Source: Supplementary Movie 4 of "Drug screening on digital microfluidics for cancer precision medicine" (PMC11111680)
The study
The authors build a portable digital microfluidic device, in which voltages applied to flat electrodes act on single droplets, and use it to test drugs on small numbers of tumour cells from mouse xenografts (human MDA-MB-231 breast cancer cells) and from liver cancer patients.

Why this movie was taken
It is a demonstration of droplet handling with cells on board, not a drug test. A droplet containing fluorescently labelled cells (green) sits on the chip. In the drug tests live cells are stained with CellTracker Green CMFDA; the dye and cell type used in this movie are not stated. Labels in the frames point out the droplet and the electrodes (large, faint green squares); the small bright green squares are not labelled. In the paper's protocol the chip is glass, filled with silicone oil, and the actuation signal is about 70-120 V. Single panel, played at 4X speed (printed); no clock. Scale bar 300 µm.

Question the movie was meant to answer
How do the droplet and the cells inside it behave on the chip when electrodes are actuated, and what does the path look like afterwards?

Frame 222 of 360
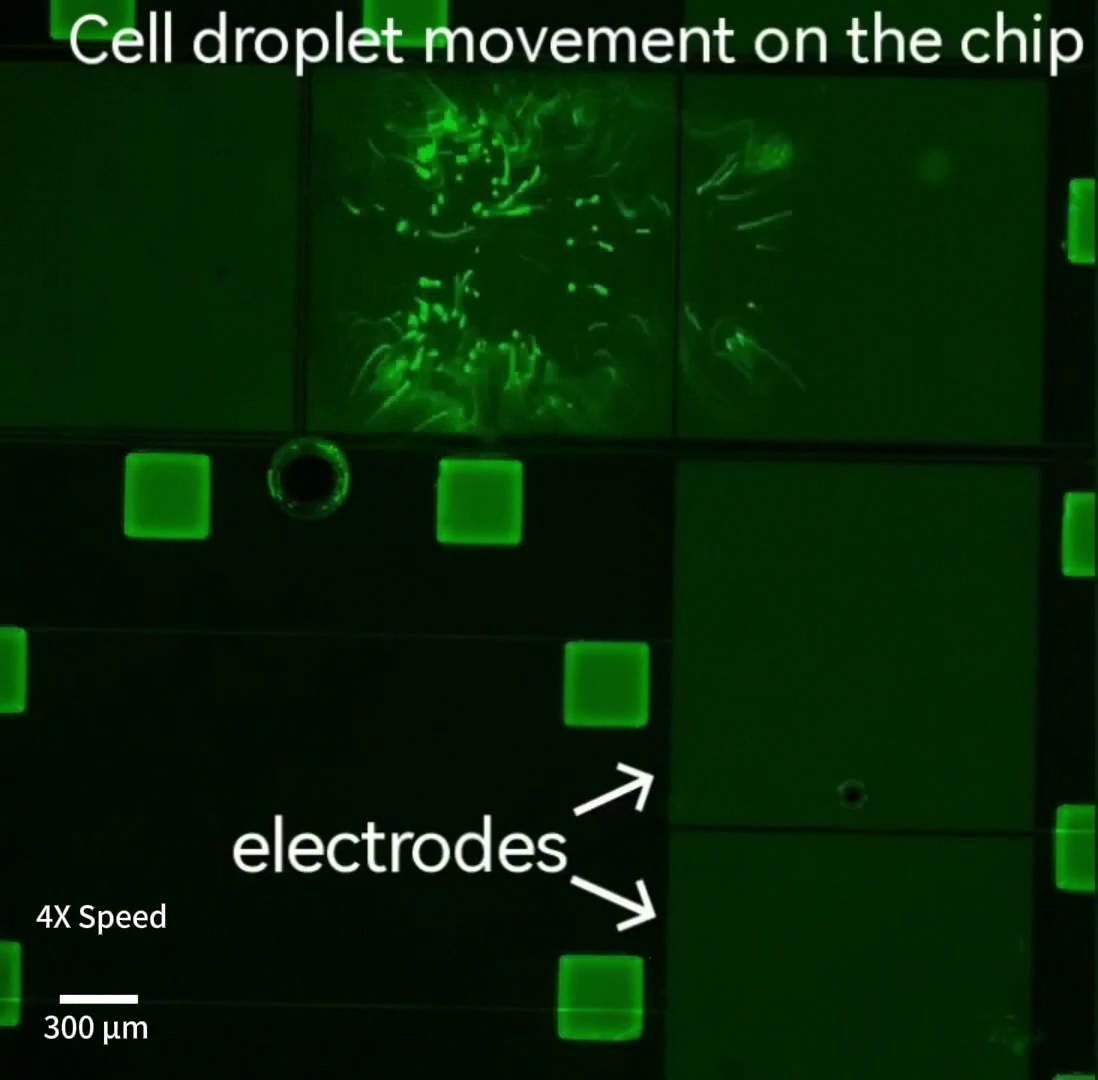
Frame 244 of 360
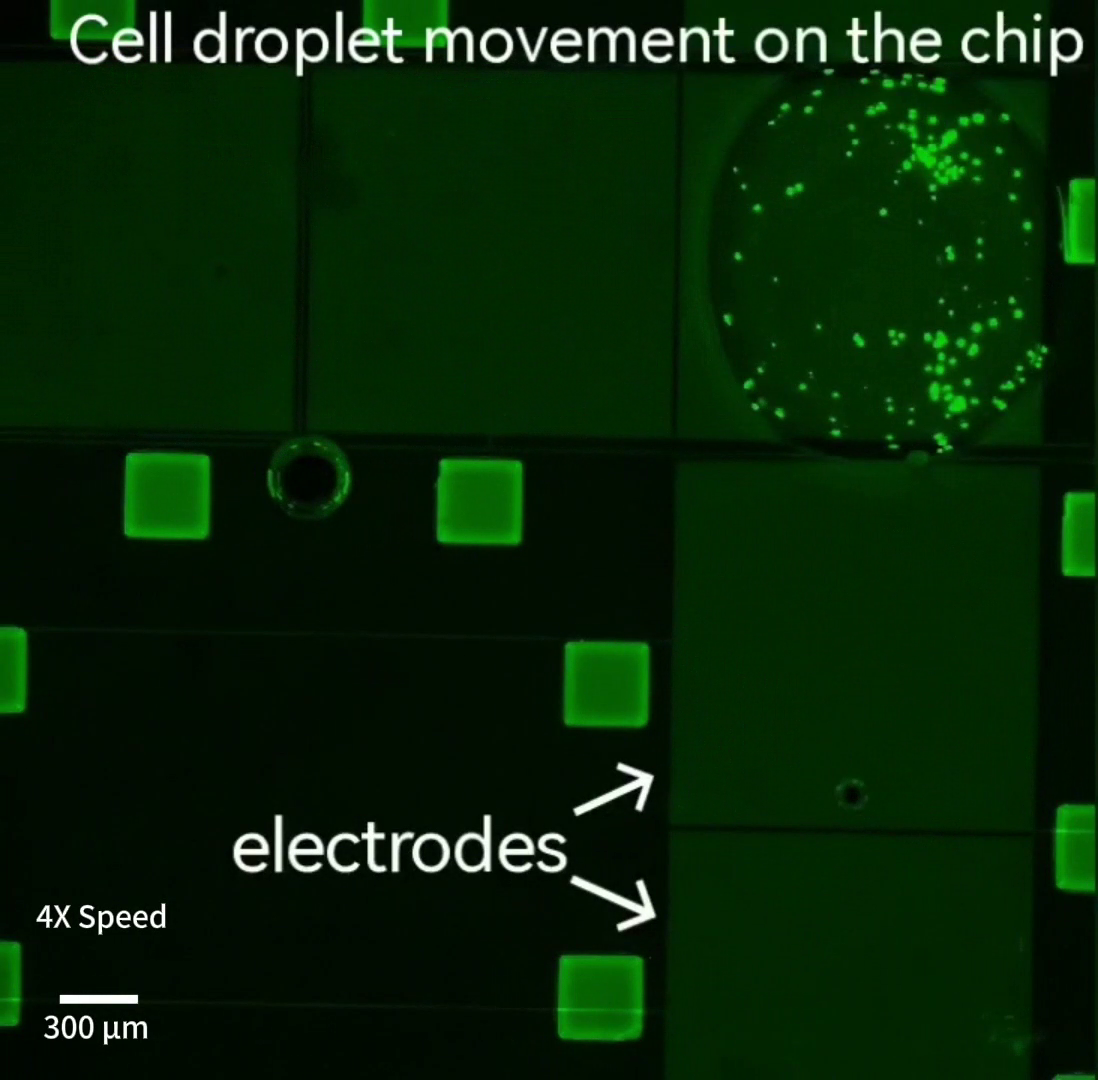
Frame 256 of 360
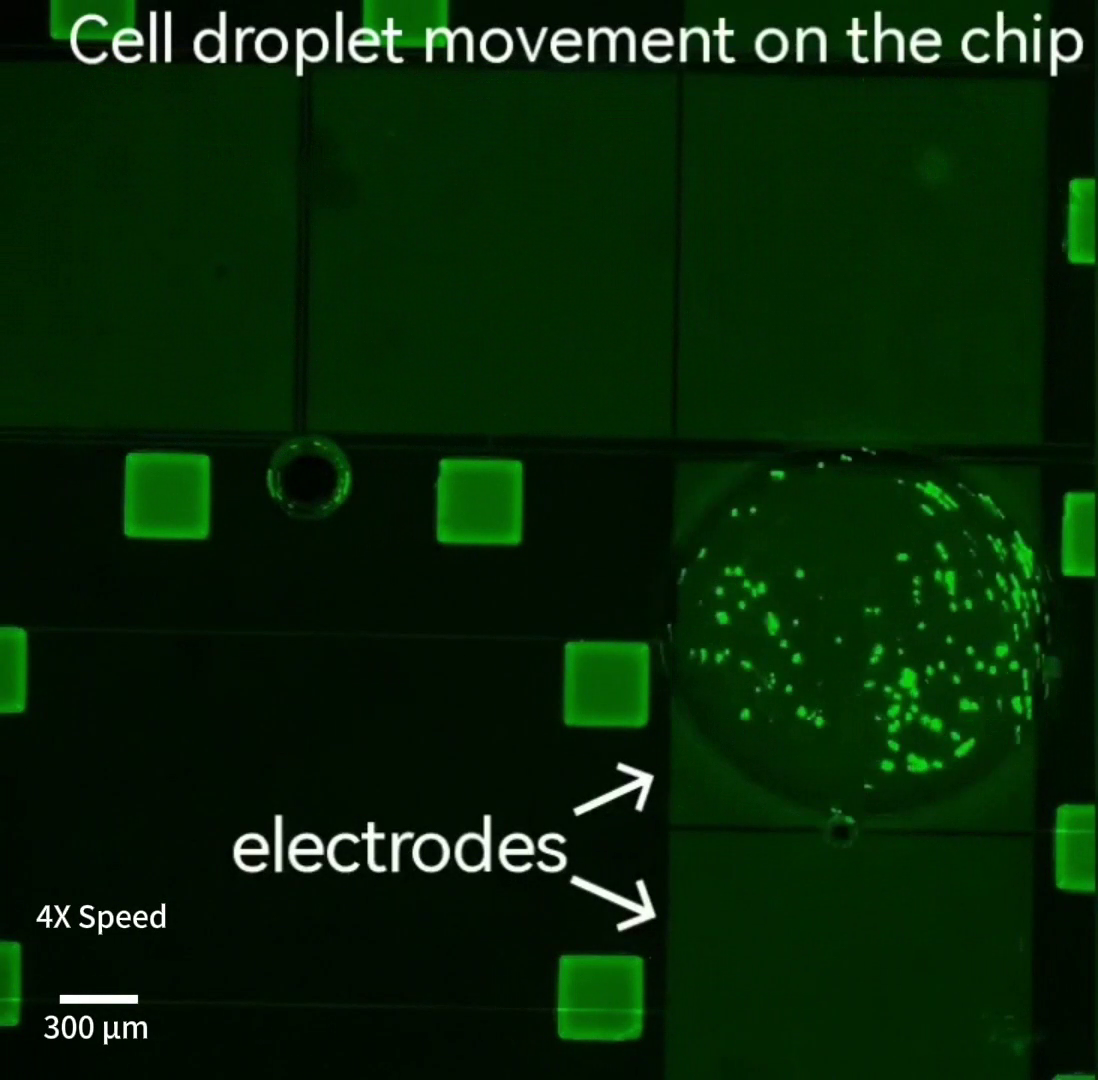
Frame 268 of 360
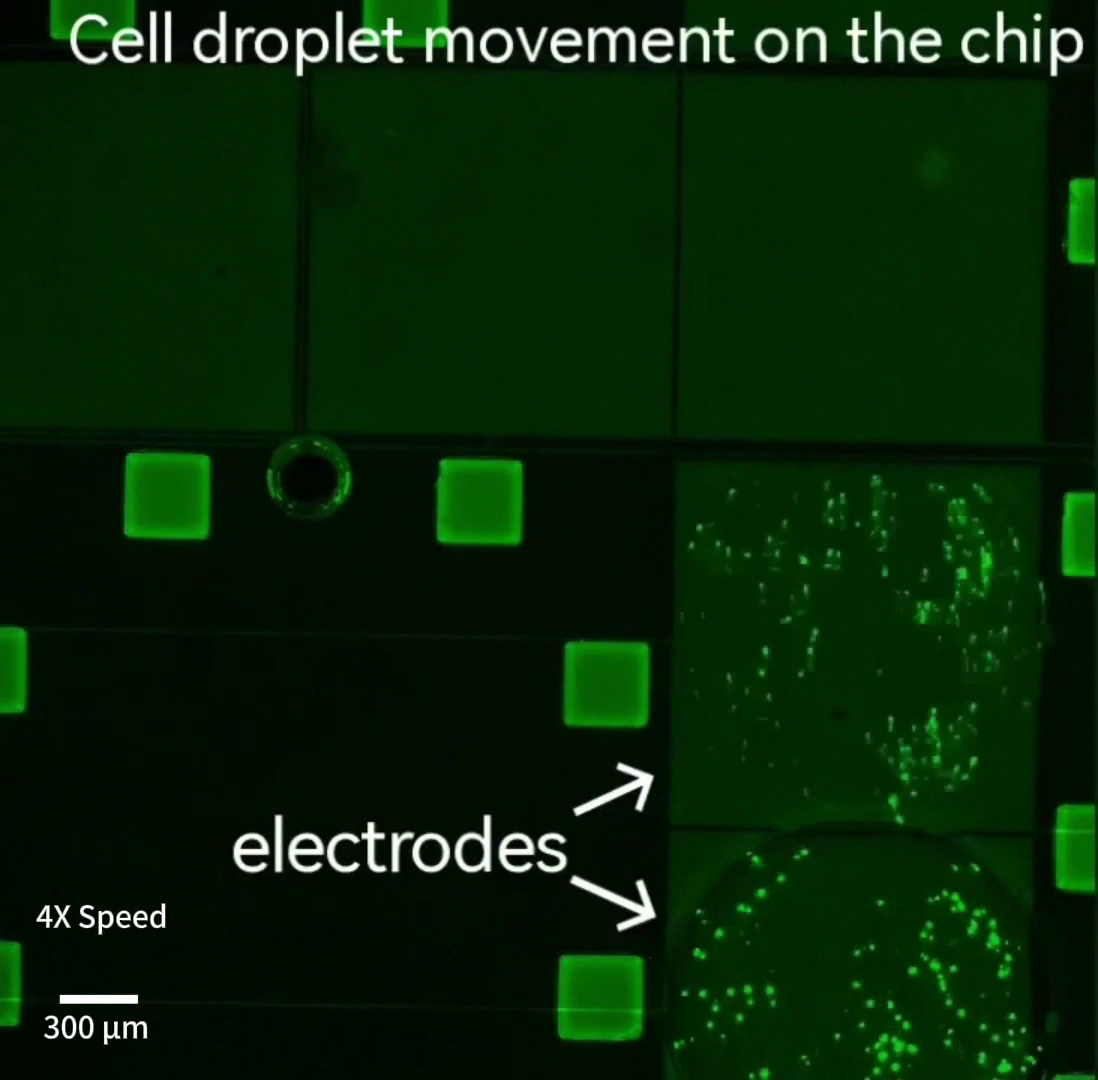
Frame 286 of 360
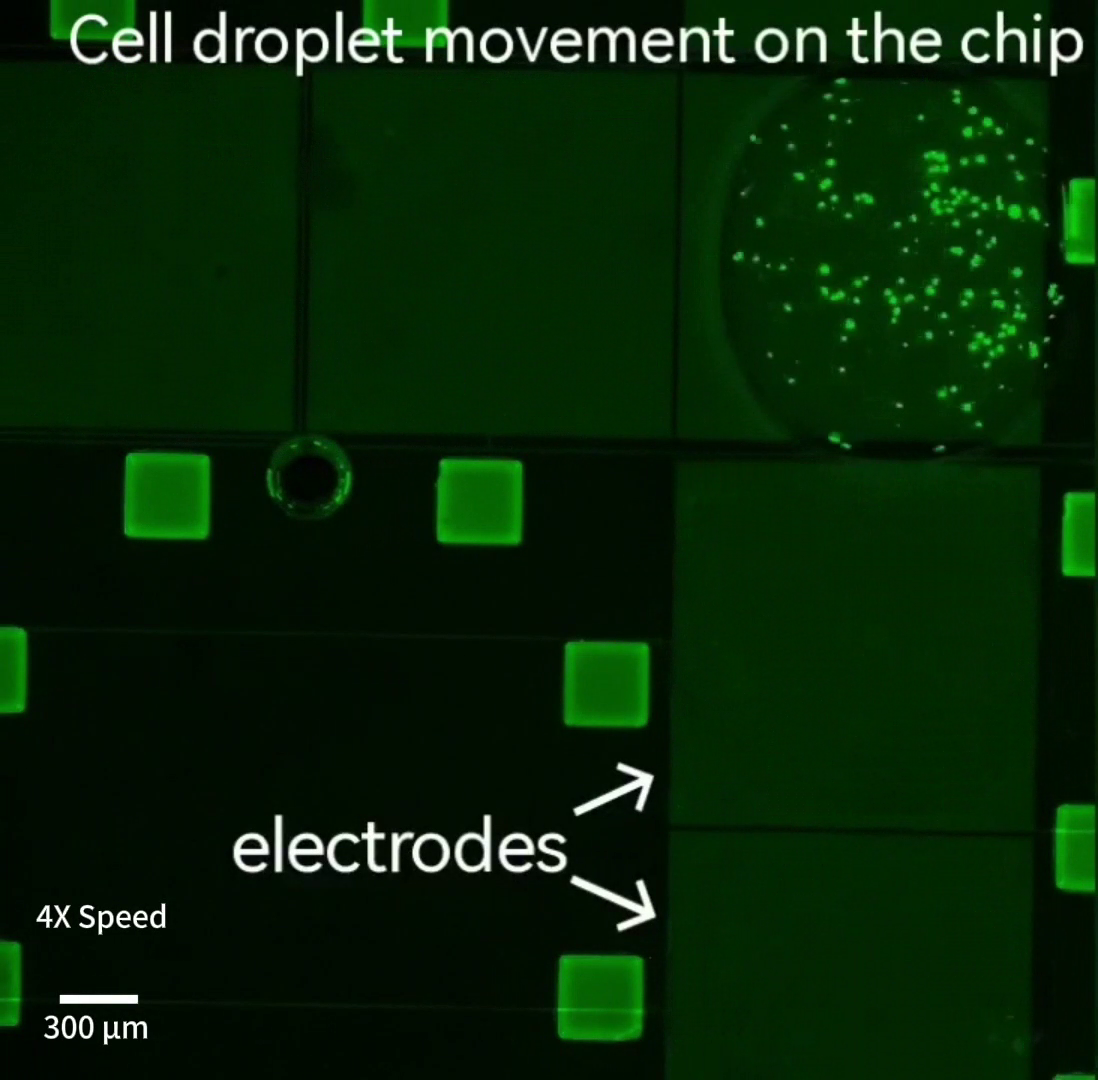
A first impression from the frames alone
Cells circulate in looped paths while the droplet is spread over an electrode; the loops are gone once it rounds up. Seen: hooked, oval and looped trails up to about 350-400 µm appear while the liquid reaches the electrode corners. Central groups mostly stay as spots, and the trails are gone once the rim is round. In frames 331-342 two successive pictures show different loops, the second without the old droplet position, so circulation outlasts the crossing. Known: alternating fields can drive flow in electrowetted droplets by shaking the interface or by uneven heating. Inference: a voltage-sustained set of corner vortices mixes and shears the cells. The background describes droplet handling, not this internal flow. Leftover arrival flow is a weaker but live alternative, because voltage timing is not shown.

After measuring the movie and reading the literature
Cells sometimes swirl while the droplet is spread
In 2 of 10 fully visible moves of one droplet, cells near its edges and corners swirled in loops a few tenths of a millimetre across while the droplet was spread out of its round shape, and lay almost still once it was round; a known stirring effect of alternating voltage is the likeliest cause, but the voltage was not recorded.

What cannot be settled comes first: there is no voltage record, on/off test, tracer or viability stain, so what drives the flow, and whether it harms cells, is untested.

What is seen is a droplet whose cells mostly ride as passengers. Each picture is a long exposure held for five or six frames, so a trail is a cell's path. Of ten crossings fully in view, two show clear loops, one a small weak loop, one an ambiguous swirl, and six only dashes or short hooks.

In the first clear case the cells are still for two exposures (spot brightness kept 1.02-1.03). Hooks then appear, and the next exposure has both flanks full of loops with old positions nearly abandoned (0.04-0.21). The drop is straddling two electrodes, apparently snagged, not simply spread over one. In the second, one exposure mixes old and new positions; the next has no trace of the old place but fresh, near-closed corner ovals about 0.37-0.39 mm long, plus spots at the later resting places. Circulation therefore continued after arrival, and had stopped by the next, round picture.

Several measurements cut against a broad claim. Squared drops at 101, 245 and 268-271 lack clear loops. Exposure 72 has curved trails with a round rim. Spot brightness is not a true clock: old and new positions sum to 1.40 in exposure 42, so I use it only for order and give no duration or speed.

Leftover momentum is unlikely: one case starts from rest, and in a 100 um gap momentum should fade in about a millisecond (inference). Continued forcing by the alternating field is my best explanation, at about 60%; slow or repeated rim motion is a serious rival at about 30%, especially for the snagged case. Variable press length could explain why loops are rare, since the device is driven by buttons and relays, but this was not measured.

The other four movies do not resolve cells. The paper's searched text, supplementary text, Fig 1 and Figs S1, S2, S10 and S11, and searched review file do not report internal flow. The nearest opened paper, PMC10459807, shows vortices in an AC EWOD drop caused by barrier-shaped electrodes; PMC6915365 reviews field-driven vortices. What remains as new is narrow: corner loops of cells on a plain square electrode after arrival, in one crossing of one droplet. It is a largely expected instance of a known kind.

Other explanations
(1) Slow or repeated rim motion, about 30%. A snagged crossing (bright tail at the left rim, 204-216), rim relaxation or repeated presses move liquid to and fro, drawn as hooks by a long exposure. Strong for 216-232; weaker for the near-closed ovals in 337, though repeated presses within that exposure are not excluded. It also fits the absence of loops in most crossings.
(2) Inertial leftover of the crossing, about 5%. Against: onset from rest at 216 (seen) and about 1 ms viscous decay (inferred). For: voltage timing is unknown.
(3) Double exposure, frame blending or compression, about 5%. Exposures 42, 331 and 337 do mix states and brightness sums to 1.40 in 42; but mixing still pictures cannot make continuous curved trails, and the still control (204 to 210) has none.
(4) Within the driven flow: electrothermal, interface-oscillation streaming or dielectrophoresis at electrode edges. Undecidable without frequency and conductivity.
(5) Shear or heat damage: untested; nothing in this movie measures it.

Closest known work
Nearest opened: PMC10459807, an AC EWOD chip at 1 kHz with 100 um gap, where particles and dye show vortices made by barrier-shaped electrodes during transport. Same: vortices inside an AC-driven sandwiched drop. Differs: its vortices are tied to electrode shape and passage, and it describes mostly straight internal flow on plain rectangular electrodes. Left as new: near-closed corner loops of cells on a plain square electrode after arrival, seen clearly in one exposure of one crossing.
PMC6915365 (opened): review of AC electrothermal flow with microvortices above electrodes; its reference 82 is titled as a study of electrothermal flow inside an AC EWOD droplet (that paper not opened).
PMC4416819 (opened): embryos in EWOD drops, carried faster near the interface during moves; no loops while held.
PMC6190310 (abstract only): AC continuous electrowetting of a liquid-metal drop drives mixing; a different system.

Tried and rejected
Automated blob length: merged blobs and fixed background objects contaminate it; loop size read by eye. Corner-occupancy fraction: did not separate square from round, since the round drop is off-centre. Spot brightness as dwell time: rejected as a clock, because old plus new positions sum to 1.40 in exposure 42; kept only for order. Earlier duration of 0.75-0.9 s withdrawn. A clean single-electrode hold at 216-232: rejected, the drop straddles two. 'Spread shape always gives loops': rejected by the count. Checks failed or returned nothing and were rerun as 16 and 39. No speed given: playback rate and exposure time unknown.

